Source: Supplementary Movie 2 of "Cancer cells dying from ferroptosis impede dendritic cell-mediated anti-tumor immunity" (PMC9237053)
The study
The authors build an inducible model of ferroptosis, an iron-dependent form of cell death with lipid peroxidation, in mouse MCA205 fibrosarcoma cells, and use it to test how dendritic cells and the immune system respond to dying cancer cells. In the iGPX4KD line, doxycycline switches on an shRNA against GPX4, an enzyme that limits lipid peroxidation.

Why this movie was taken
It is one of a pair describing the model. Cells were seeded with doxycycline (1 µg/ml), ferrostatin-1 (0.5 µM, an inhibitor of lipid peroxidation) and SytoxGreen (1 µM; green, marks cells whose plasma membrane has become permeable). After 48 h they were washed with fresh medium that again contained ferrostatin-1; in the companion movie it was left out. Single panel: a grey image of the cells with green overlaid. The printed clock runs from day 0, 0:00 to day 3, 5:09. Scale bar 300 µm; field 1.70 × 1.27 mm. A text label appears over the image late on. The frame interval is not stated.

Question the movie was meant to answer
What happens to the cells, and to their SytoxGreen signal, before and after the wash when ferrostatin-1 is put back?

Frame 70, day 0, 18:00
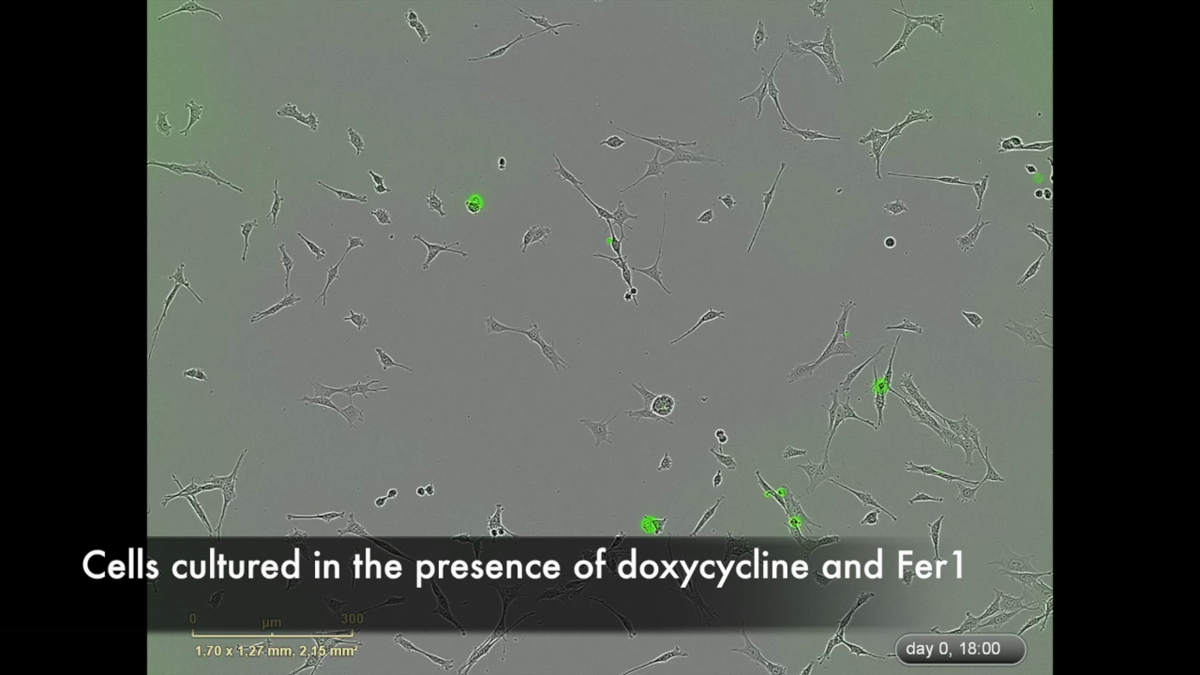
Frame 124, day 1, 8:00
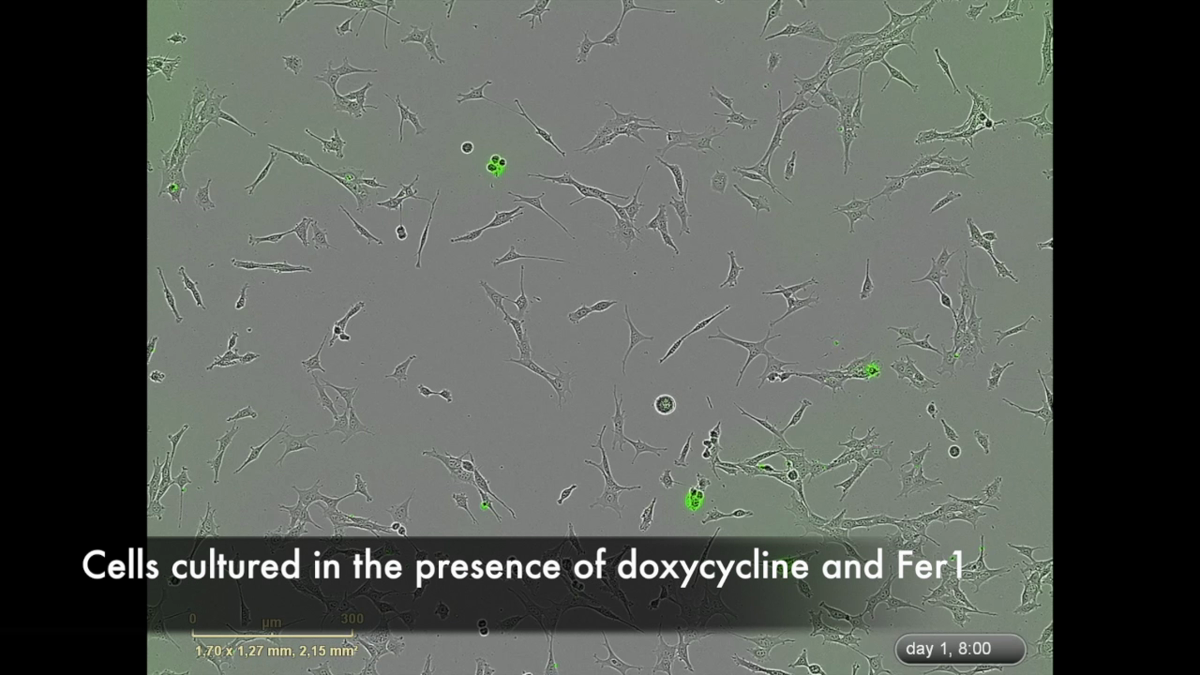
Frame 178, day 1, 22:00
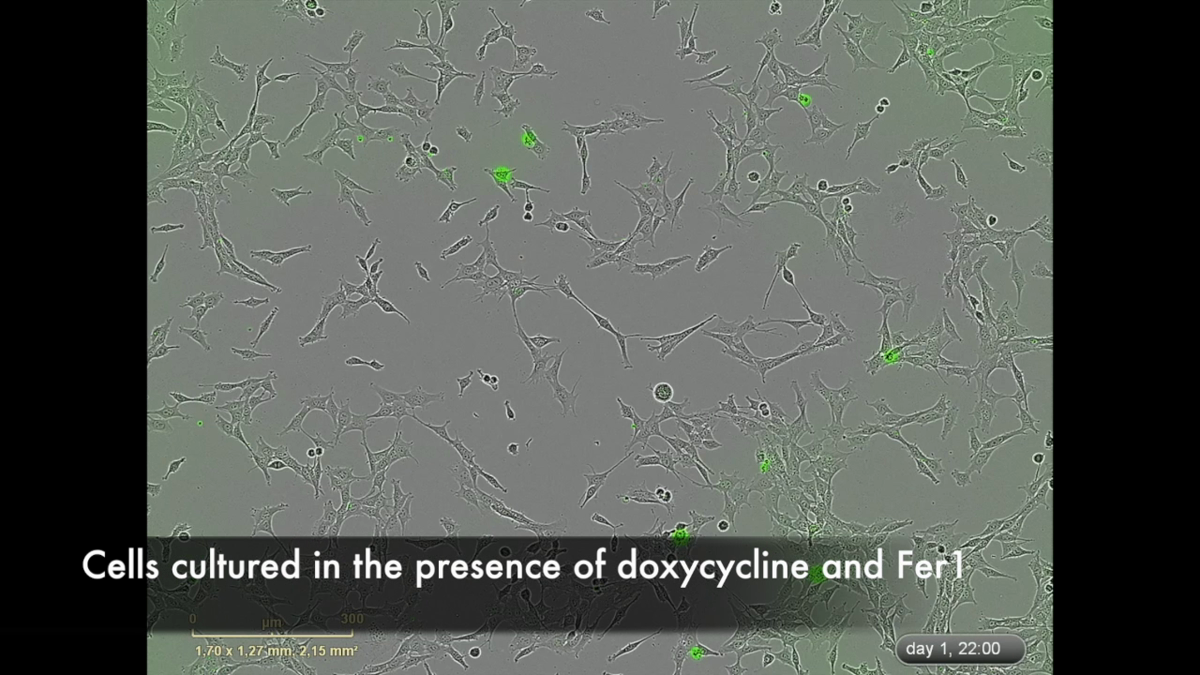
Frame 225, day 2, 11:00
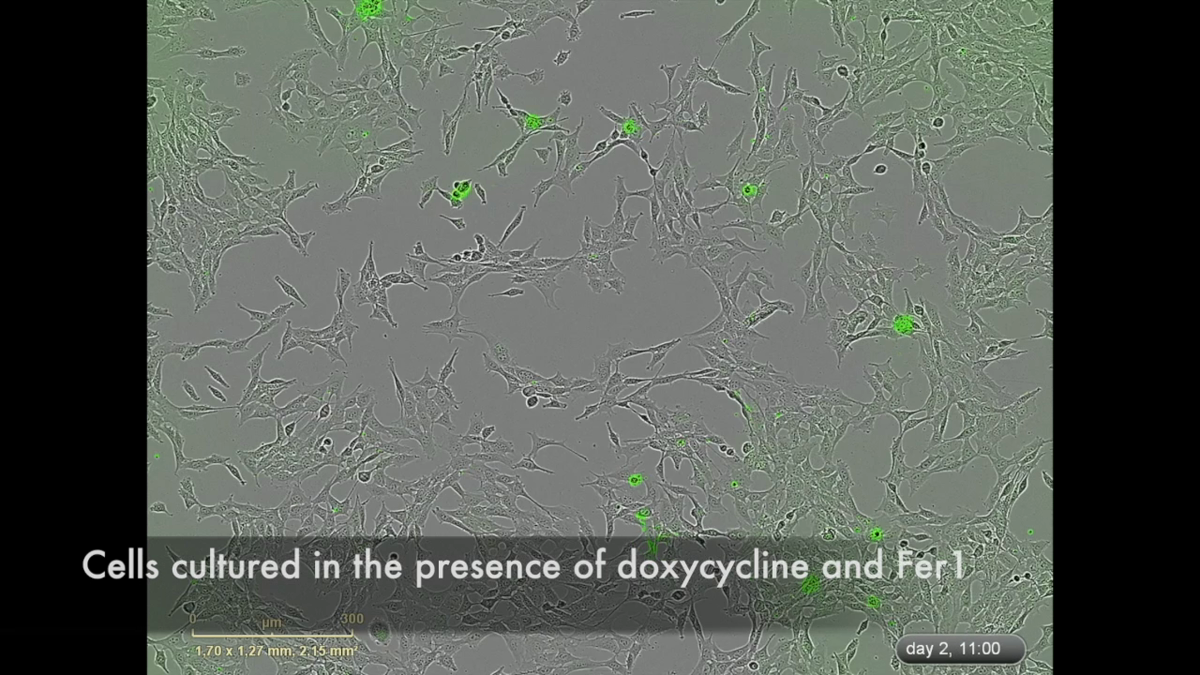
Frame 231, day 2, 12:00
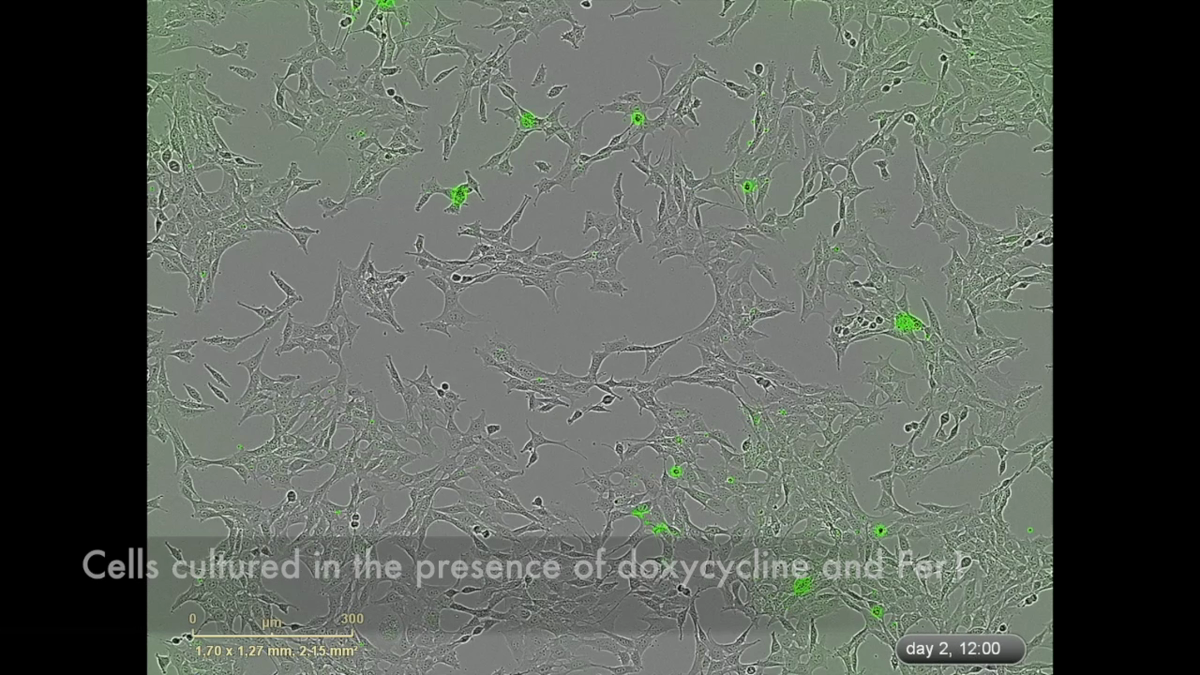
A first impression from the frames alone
Living fibrosarcoma cells carry SytoxGreen-positive material for more than two days. Seen: the positive masses stay with spread, moving cells, change shape with them and survive the wash, while several isolated positive bodies disappear. The upper mass drifted freely before a cell reached it, and is two positive bodies by day 1, 22:00. Known: SytoxGreen normally marks cells with open membranes, and dead cells do not crawl. Inference: the cells bind or engulf nucleic acid-rich dead material. A second possibility is that some carriers were briefly permeable, resealed and kept stained nuclei. Either way, in this assay a bright patch is not always one dead cell, and tumour cells may compete with dendritic cells for corpses.

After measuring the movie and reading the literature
Living tumour cells drag dead cells along
In two films of one mouse sarcoma cell line, living cells bound and carried seven of eight inspected dye-stained dead cells, two of them for more than two days, but the films cannot show whether a corpse is swallowed or only stuck on.

The needed test, whether the dead material lies inside or on the living cells, cannot be run on these flat, compressed movies. What follows supports binding and carrying, not engulfment.

The cultures hold one sarcoma line kept alive by ferrostatin-1. A few cells die anyway, as in the paper's own untreated and rescued wells. While cells were sparse, nine green bodies could be followed for ten or more images in the two movies, and eight were inspected. All eight were bound by a spread cell, and seven then moved with cells; the eighth stayed within about 20 pixels. Two of the eight were carried for more than two days. Stage drift is too small to explain this.

Three of the eight were green and free before any cell arrived. In the companion movie one sat still for about 26 hours; once a cell reached it, its hourly movement tripled. The other two already drifted while free, so movement alone is not proof of carrying. The upper mass was touched at about 6-8 h and then carried by what looks like one isolated cell for most of a day, through an apparent division. The right mass began as a blebbing cell that turned green and was bound by its neighbour. Resealed living carriers are therefore a poor explanation for these four; for the others the start of contact was not seen.

The "two positive bodies" have a different origin from a split. A dark unstained sphere lay still for a day, was collected, turned green while attached, and left with another cell; the signal budget agrees. This is one event.

Some results go against the stronger reading. Of twelve bodies just before the wash, only four are clearly present after it, including both large masses; two are uncertain and six are not found, two of them long associated with cells. Cargo stays round with a halo wider than the cell for a day or more, and the sphere took up an impermeant dye while attached. Both suit a corpse on the surface. Small green pieces moving off with other cells, in three cases, suggest some uptake but could be adhering debris.

The paper uses the movies for death and rescue only and measures uptake by dendritic cells and macrophages. Engulfment of dead kin by dividing non-phagocytes is known, and astrocytes gather corpses in time-lapse. What remains new is the duration, the carrying by migrating cells and the passing on of pieces. The modest lesson: a green patch on a live cell need not be that cell's death.

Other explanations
1. Stuck on top, never internalised: ~0.4 overall, ~0.6 for the first day of each large cargo. For: round shape, halo, wash losses. Against as a full account: small pieces leaving with cells, which could also be surface debris. Needs z-stacks.
2. Resealed carriers keeping stained nuclei: ~0.03 for the 3 bodies seen free first and the right mass, whose death is seen; not excluded for the other 4 or for small spots, where the start of contact was not seen.
3. Chance overlap or passive drift: ~0.04. Against: joint movement over many hours in 7 of 8, the Movie 1 switch, the sphere collected after ~24 h. For: free bodies can drift, and the coverage test is weak.
4. Stage drift: excluded.
5. Different corpses or carriers at each image: ~0.03 early; real later (right mass gains signal, carriers become clusters).
6. Contaminating phagocytes: ~0.03; carriers look like the other dividing spindle cells, untested by marker.

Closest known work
Nearest opened: PMC7864402: normal mesenchymal and epithelial lines engulf added homotypic necrotic cells, even in mitosis, proved by z-stack. Same: dividing non-phagocytes take dead kin. Differs: heat-killed cells, 1-6 h, fixed cells, internalisation shown. 
PMC6695441 (opened): 21 normal lines, fibroblasts included; cites earlier work that necrotic cancer cells are engulfed by live homotypic cells. 
PMC3312890 (opened): time-lapse of astrocytes adhering to, gathering and storing whole corpses; those astrocytes do not migrate. 
Abstract only: PMC9818278 and PMC10453162 (breast cancer and melanoma lines), PMC9632905 (engulfment by senescent tumour cells, live imaging), PMC7461560 (fibroblasts, time-lapse).
Left as new: only the duration (over two days in 2 of 8), carrying by migrating cells, and hand-on of pieces, in MCA205; not found in 10 searches, which is not proof of absence.

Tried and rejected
Cell-coverage null test: weak (0.53-0.78) and biased by masking green pixels; it does not support the claim. Step size as a general test of carrying: fails, since two free bodies drift. 'Survives the wash' as a general statement: narrowed to 4 clear of 12. Second positive body as a split of the first: rejected. Signal decay of the upper and right masses as digestion: rejected, confounded by merging, overlap and focus. Carrier identity after confluence: cannot be assigned. Competition with dendritic cells: none present.

